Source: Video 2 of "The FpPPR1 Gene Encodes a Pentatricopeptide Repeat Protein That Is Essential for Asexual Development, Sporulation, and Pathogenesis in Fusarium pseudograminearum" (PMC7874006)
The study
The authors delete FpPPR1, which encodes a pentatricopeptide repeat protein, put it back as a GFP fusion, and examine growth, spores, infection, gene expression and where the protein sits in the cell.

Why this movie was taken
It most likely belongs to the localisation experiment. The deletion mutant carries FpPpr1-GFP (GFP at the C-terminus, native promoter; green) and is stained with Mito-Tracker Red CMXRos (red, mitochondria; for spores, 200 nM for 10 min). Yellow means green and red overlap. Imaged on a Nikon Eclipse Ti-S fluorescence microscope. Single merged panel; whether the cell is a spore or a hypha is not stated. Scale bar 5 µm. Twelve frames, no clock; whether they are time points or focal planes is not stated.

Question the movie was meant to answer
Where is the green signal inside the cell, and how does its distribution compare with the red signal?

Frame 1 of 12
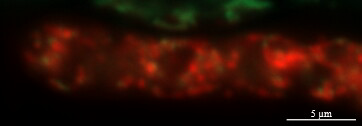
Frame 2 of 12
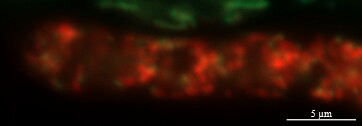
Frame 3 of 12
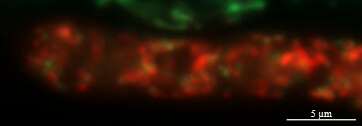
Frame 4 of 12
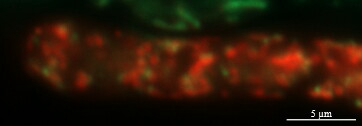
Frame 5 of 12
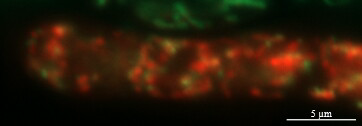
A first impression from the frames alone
The GFP channel rises more in the dye-loaded cell than in its dye-poor neighbour: possible relief of energy transfer from FpPpr1-GFP to MitoTracker. Seen: the neighbour shows clear GFP-channel signal from frame 1 and changes modestly, while the heavily stained main cell goes from almost pure MitoTracker appearance to many GFP-bearing sites by frames 9-12. Rescaling a whole channel would raise both cells, so it does not easily explain the difference. Established: GFP emission overlaps the absorption of rosamine dyes, so a densely loaded dye within a few nanometres can quench GFP, and acceptor bleaching or loss relieves this. Inference: if FpPpr1-GFP and CMXRos share the matrix, colocalised GFP would look faint at first and brighten as dye is lost, so the overlap image would understate mitochondrial GFP. The rise would then be indirect evidence of close association. Alternatives are per-frame display scaling hiding dye bleaching, a green-shifted dye photoproduct, flavin autofluorescence, faster GFP bleaching or focus loss in the neighbour, or real accumulation.

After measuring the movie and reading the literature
Green brightens in the stained cell, cause unproven
In one movie of two touching fungal cells, the green signal roughly doubles in the heavily dye-stained cell relative to its poorly stained neighbour, but where it rises inside the stained cell does not follow the dye, so the movie gives no support to the idea that fading red dye is unmasking the green protein.

This rests on one pair of touching cells in one movie, without raw channels, exposure, clock, dye-only cells or lifetimes, so no cause can be proved. The supplementary legend says these videos show stained spores or hyphae of the complemented strain, filmed on a Zeiss Axio Imager M2; this is most likely hyphae avi-2.

The observation holds. The main cell is full of MitoTracker; its neighbour has filamentous green mitochondria and little red. Relative to the neighbour, displayed green in the main cell doubles (0.55 to 1.07), as does its fine structure. The brightest green moves from the neighbour in frame 1 to the main cell from frame 8 onward. One monotone display curve cannot reverse that order, so the first reader was right that simple rescaling does not explain it. Yet empty background also rises, and most of the neighbour's mean rise is that pedestal.

If the rise were relief of energy transfer to locally loaded dye, dye-rich sites should rise most. They do not: the fold ratio of dye-rich to dye-poor is 0.91 (0.82-1.01), while simulated quenching and relief give 1.25, 1.18 and 1.09 from strong to weak. Quenching strong enough for a twofold rise is the best excluded. Tracked sites agree in 5 of 5 seed frames, but weak quenching overlaps on that test. Equal quenching in all mitochondria would escape both. Displayed red does not fall, but scaling may hide bleaching.

In 0 of 3 sister movies does the rise repeat. Green falls in dye-rich and dye-poor regions of Video_1 and Video_3; the Video_4 spore changes 52 to 58 at its dye-poor end and 61 to 69 at a dye-rich end. A small upward drift of the dye-rich/dye-poor green ratio in Video_1 and Video_4 leans weakly towards the idea. None of them contains a dye-poor neighbour.

My leading reading, at 45%, is a change of green display or exposure plus faster fading of the bright neighbour. The neighbour's faint red follows its green shape and falls relative to it, which fits rising gain or real red loss. Against it, unequal fading was not measured, Video_1 fades nearly evenly, and image noise does not show a large gain change. Real concentration of the protein into puncta, or a dye photoproduct, remain possible.

The paper reports static overlap only. The nearest design I opened is STAT6-GFP with CMXRos. What is left as new is an unexplained brightness difference in one cell pair. It is not evidence of nanometre proximity, and colour balance in such merged movies should not be compared between frames or cells.

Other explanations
1. Relief of GFP-to-MitoTracker energy transfer (about 7%). For: spectra overlap (established knowledge); the stained cell is the one that rises; selected puncta lose red while gaining green (p2: G 37 to 157, R 114 to 72; upper patch: G 60 to 148, R 103 to 78); high/low dye ratio of green drifts up in Video_1 (0.52 to 0.56) and Video_4 (0.42 to 0.56, where the dye-rich class includes the red wall and the background is clipped at first). Against: dye-rich/dye-poor fold ratio in the main cell is 0.91 (95% block bootstrap 0.82-1.01; 1.84 versus 1.98-fold); simulated added quenching and relief gives 1.25, 1.18 and 1.09 from strong to weak. Strong quenching, the kind needed for a twofold rise, is the best excluded. At 35-38 green sites per seed frame, green and red slopes correlate +0.13 to +0.43 in 5 of 5 seeds, and green slope versus early red is -0.28 to -0.02; strong simulated relief gives -0.29 to +0.04 and +0.16 to +0.34. Weak quenching overlaps the data on the slope test. Equal quenching everywhere would escape all these tests.
2. Real change or concentration of FpPpr1-GFP, or movement in depth (about 22%). For: puncta emerge, 3.5-fold at p1. Against: the whole cell rises evenly; sharpness flat.
3. Green dye photoproduct or flavin (about 10%). For: confined to the stained cell; dG-dR r 0.38. Against: no larger factor at dye-rich sites; not seen in stained cells of Video_1 and Video_3.
4. Whole-channel rescaling alone (about 2%): rejected by rank reversal. About 14% unassigned.

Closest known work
Nearest opened on design: PMC3559584 (passages), STAT6-GFP with MitoTracker Red CMXRos in live cells; same kind of colocalisation, no quenching passage returned.
PMC7874006 (source, opened): same strain and dye, static overlap only.
PMC11853634 (passages): illumination of CMXRos, Red FM or TMRM changes mitochondrial shape; same dye and light stress, not GFP brightening.
PMC11543600 (passages): photoconversion of other dyes to blue-shifted products, cites LysoTracker Red turning green; similar artefact class, CMXRos not in the passages.
PMC13030966 (passages): MitoTracker leaves GFP-labelled mitochondria and enters other cells; not energy transfer.
PMC1995760, PMC2571114 (not opened, abstract openings): donor dequenching by acceptor bleaching is a standard method with fluorescent proteins.
Ten title/abstract searches surfaced no report of CMXRos quenching matrix GFP. What is left as new is only an unreported brightness difference in one cell pair, cause unknown.

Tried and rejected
Whole-channel rescaling alone: rejected by rank reversal. Splice: rejected. Gross defocus: sharpness flat. Noise as gain ruler: did not support a gain change; compression limits it.
Arguments I withdraw after simulation: green rising with red in frame 1, and log fold rising with red change (+0.53), also occur with imposed quenching (11.4-31 versus 5.9-8.6 to 9.2-18.7 across red fifths; +0.23 to +0.41), so they do not exclude it.
Four hand-picked puncta, three of which ended with less red, were chosen for late brightness; one set of 46 sites chosen without regard to red gave rho +0.50, and five further sets gave +0.13 to +0.43. An R/G split including halo was replaced by cell-only masks.

